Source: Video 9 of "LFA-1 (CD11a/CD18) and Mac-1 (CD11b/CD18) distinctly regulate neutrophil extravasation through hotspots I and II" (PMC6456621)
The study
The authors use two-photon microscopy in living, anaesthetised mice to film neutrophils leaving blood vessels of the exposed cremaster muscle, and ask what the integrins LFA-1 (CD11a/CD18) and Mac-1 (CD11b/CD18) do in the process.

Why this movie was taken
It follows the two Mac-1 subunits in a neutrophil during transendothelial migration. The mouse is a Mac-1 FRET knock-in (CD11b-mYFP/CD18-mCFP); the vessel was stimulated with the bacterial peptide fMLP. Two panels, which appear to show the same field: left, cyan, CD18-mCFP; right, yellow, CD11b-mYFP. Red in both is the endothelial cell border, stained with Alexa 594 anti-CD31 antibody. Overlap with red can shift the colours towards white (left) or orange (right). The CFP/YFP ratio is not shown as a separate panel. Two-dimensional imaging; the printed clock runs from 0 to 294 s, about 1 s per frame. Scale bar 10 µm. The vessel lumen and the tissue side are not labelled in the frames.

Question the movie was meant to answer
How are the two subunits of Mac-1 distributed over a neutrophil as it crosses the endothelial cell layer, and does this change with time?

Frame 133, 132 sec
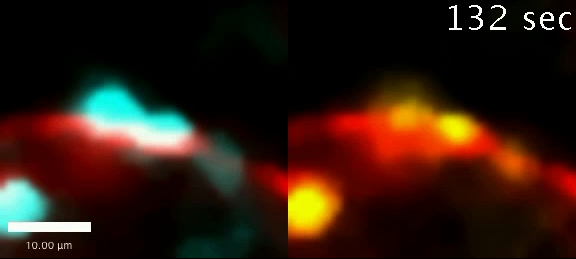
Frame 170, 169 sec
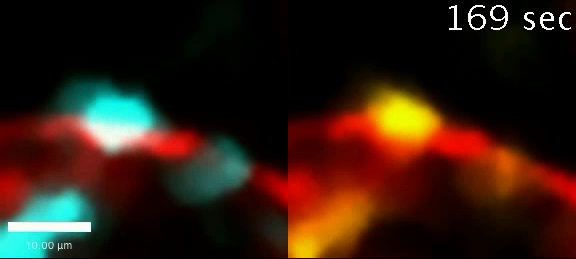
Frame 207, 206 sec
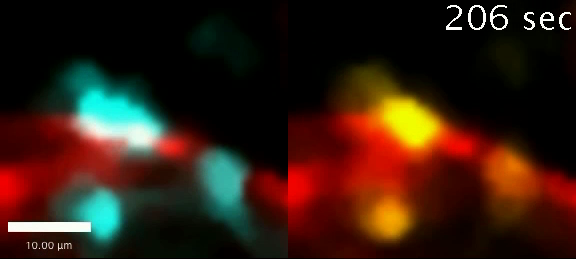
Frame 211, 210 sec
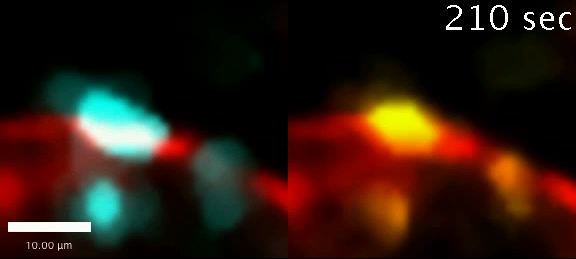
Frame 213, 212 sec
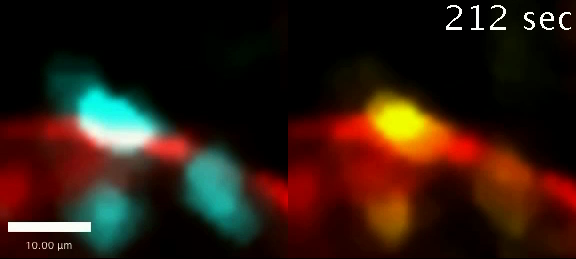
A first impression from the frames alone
CD18 almost vanishes from the luminal side, then slowly returns. Seen: the luminal CD18 rim is nearly gone from about 100 to 155 s, reappears as a shallow rim near 206-219 s and becomes a clear bulge by 253-290 s, while the neighbour keeps its place at the wall. The change runs over tens of seconds, unlike the one-second tissue jumps. Inference: the cell may partly reverse, re-extend its rear through a pore that stays open, or carry a held rear back into the plane as it stretches. Established: reverse passage through endothelium has been described, but a cell that only partly returns while its front enters tissue would be less ordinary.

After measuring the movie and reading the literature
A neutrophil's blood-side part shrinks, then partly returns
In one optical slice of one white blood cell crossing a mouse venule wall, the part on the apparent blood side almost disappears and then partly comes back while the other end reaches into tissue, but a single slice cannot show whether the cell really backed up or only turned or shifted through the plane.

A neutrophil crossing a venule wall must pass its whole body through a small opening in the endothelium. In this movie the part on the apparent blood side nearly vanishes and later returns. This is seen in one cell, in one plane. Whether the cell's luminal volume really fell and rose needs depth data, which the movie lacks.

The change in the slice is confirmed. With the CD31 ridge as the wall and frames with sudden tissue jumps removed, luminal-side CD18 area falls from 39.9 to 6.1 µm² and rises to 29.4 µm². A fixed wall line gives the same curve, and the CD31 ridge moves only about 0.6 µm against 2.4-3.7 µm for the cell edge. The return is less solid than the fall: it is about 74% of the start at a low threshold, 42% at a middle one and 23% at a high one, and weak in CD11b-YFP.

Breathing jumps have no systematic effect (22 jumps, p=0.63), although single jumps can change the area strongly. The luminal cell that passes beneath drifts away. Slow focal drift is the main rival. Against it, background changes do not track luminal area once time separation is removed. For it, the total cell section shrinks and recovers together with the luminal part (98, 75, 97 µm²), and the background changes at 240-260 during the later return, and on its left side during the fall. Drift of 1-2 µm cannot be excluded, nor can a second cell behind the first.

The best reading is that one straddling neutrophil moves its body outwards, slides along the wall and bulges part-way back while a thin lobe enters tissue (0.6). True partial reversal gets 0.25. Cause and mechanism, including any part played by Mac-1, are untested.

The paper's Fig. 4b shows two time points of this cell, both with a luminal part, joined by a one-way arrow. The last frame is labelled 02:06 there but 294 s in the movie; Video 8's frame rate suggests that Video 9's clock may count frames. The text describes back-and-forth crawling under the endothelium.

The nearest known result is aborted transmigration, filmed in the same tissue, in which a cell body enters a junction, retracts and returns to the lumen (PMC6303217). Full reverse passage is also known. What could be new is only a partial return within a continuing crossing. It has no usable repeat in the four other movies opened.

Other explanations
1. Slow focal or tissue drift through a tilted cell (about 0.25). For: single plane; lateral drift of about 14 px, 1.7 µm; total section dips; the background changes listed above. Against: background difference does not track luminal-area difference once time separation is removed (partial rho 0.13, 3 of 14 circular shifts as large; left 0.11, right -0.25). With 15 windows and no depth calibration this test is weak and cannot exclude 1-2 µm of drift.

2. A second neutrophil at the same hotspot, below or behind the first (about 0.15). For: the paper reports repeated use of one site; luminal cells pass beneath at about 185-243; the late lobe is dimmer with YFP/CFP 0.53-0.55 against 0.64. Against: the visible passing cell drifts away; growth is gradual; YFP/CFP was already about 0.5 at 120-210. Saturation and display scaling weaken the ratio.

3. CD31 line moving under a still cell: rejected as main cause (0.6 µm; fixed line gives the same curve). It adds a small part.

4. Breathing jumps: rejected for the trend.

5. Bleaching or saturation: cannot produce a return, though fading may lower its apparent size; the fall and rise appear at thresholds 60, 150 and 200.

6. Full reverse transmigration: not supported; the cell never leaves the wall and its tissue lobe lengthens.

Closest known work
Nearest: PMC6303217 (opened, keyword passages). Confocal movies of TNF-stimulated mouse cremaster define 'aborted TEM': a luminal neutrophil puts a protrusion and cell body through a junction, retracts and returns to the lumen (about 2% of crawling cells in controls, about 15% with CXCL2 blocked); also 'reverse TEM' of sub-endothelial cells. Same: tissue, CD31 label, body entering and coming back through an entry pore. Differs: those cells leave the junction completely. Left as new, if real: a partial return while the other end stays and grows in tissue, under fMLP.

PMC4504024 (opened, keyword passages): full abluminal-to-luminal passage driven by LTB4 and neutrophil elastase, with Mac-1 presenting elastase to JAM-C. Same: cremaster venule, Mac-1. Differs: complete reversal.

PMC10431918 (opened, keyword passages): uropod held at the outer vessel wall while the front advances. Differs: no luminal return in the passages read.

PMC8284598 and PMC7190919 (not opened; search text only): reverse passage raised by ageing or vascular leak.

PMC6456621: the source, opened.

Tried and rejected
- Duplicate frames: none.
- First jump detector discarded because the wall-row maximum flipped between two red structures; replaced by two-region template registration.
- Early background comparisons could be contaminated by passing cells; replaced by a static cell-free mask.
- Raw correlation of background change with luminal-area difference (rho 0.31) looked like focal drift; it drops to 0.13 after removing time separation. This weakens drift but does not exclude it.
- A step at 235-249 in luminal CFP coincides with a background change and is left open; it is less clear in the area curve (14.3, 18.4, 19.5 µm²).
- Moving CD31 line, breathing jumps, and docking of the visible luminal cell: not supported as main cause.
- Not run: quantification of other movies; any depth test (no depth data).
- Five searches found no description of a partial return within a crossing; that is a limited search.

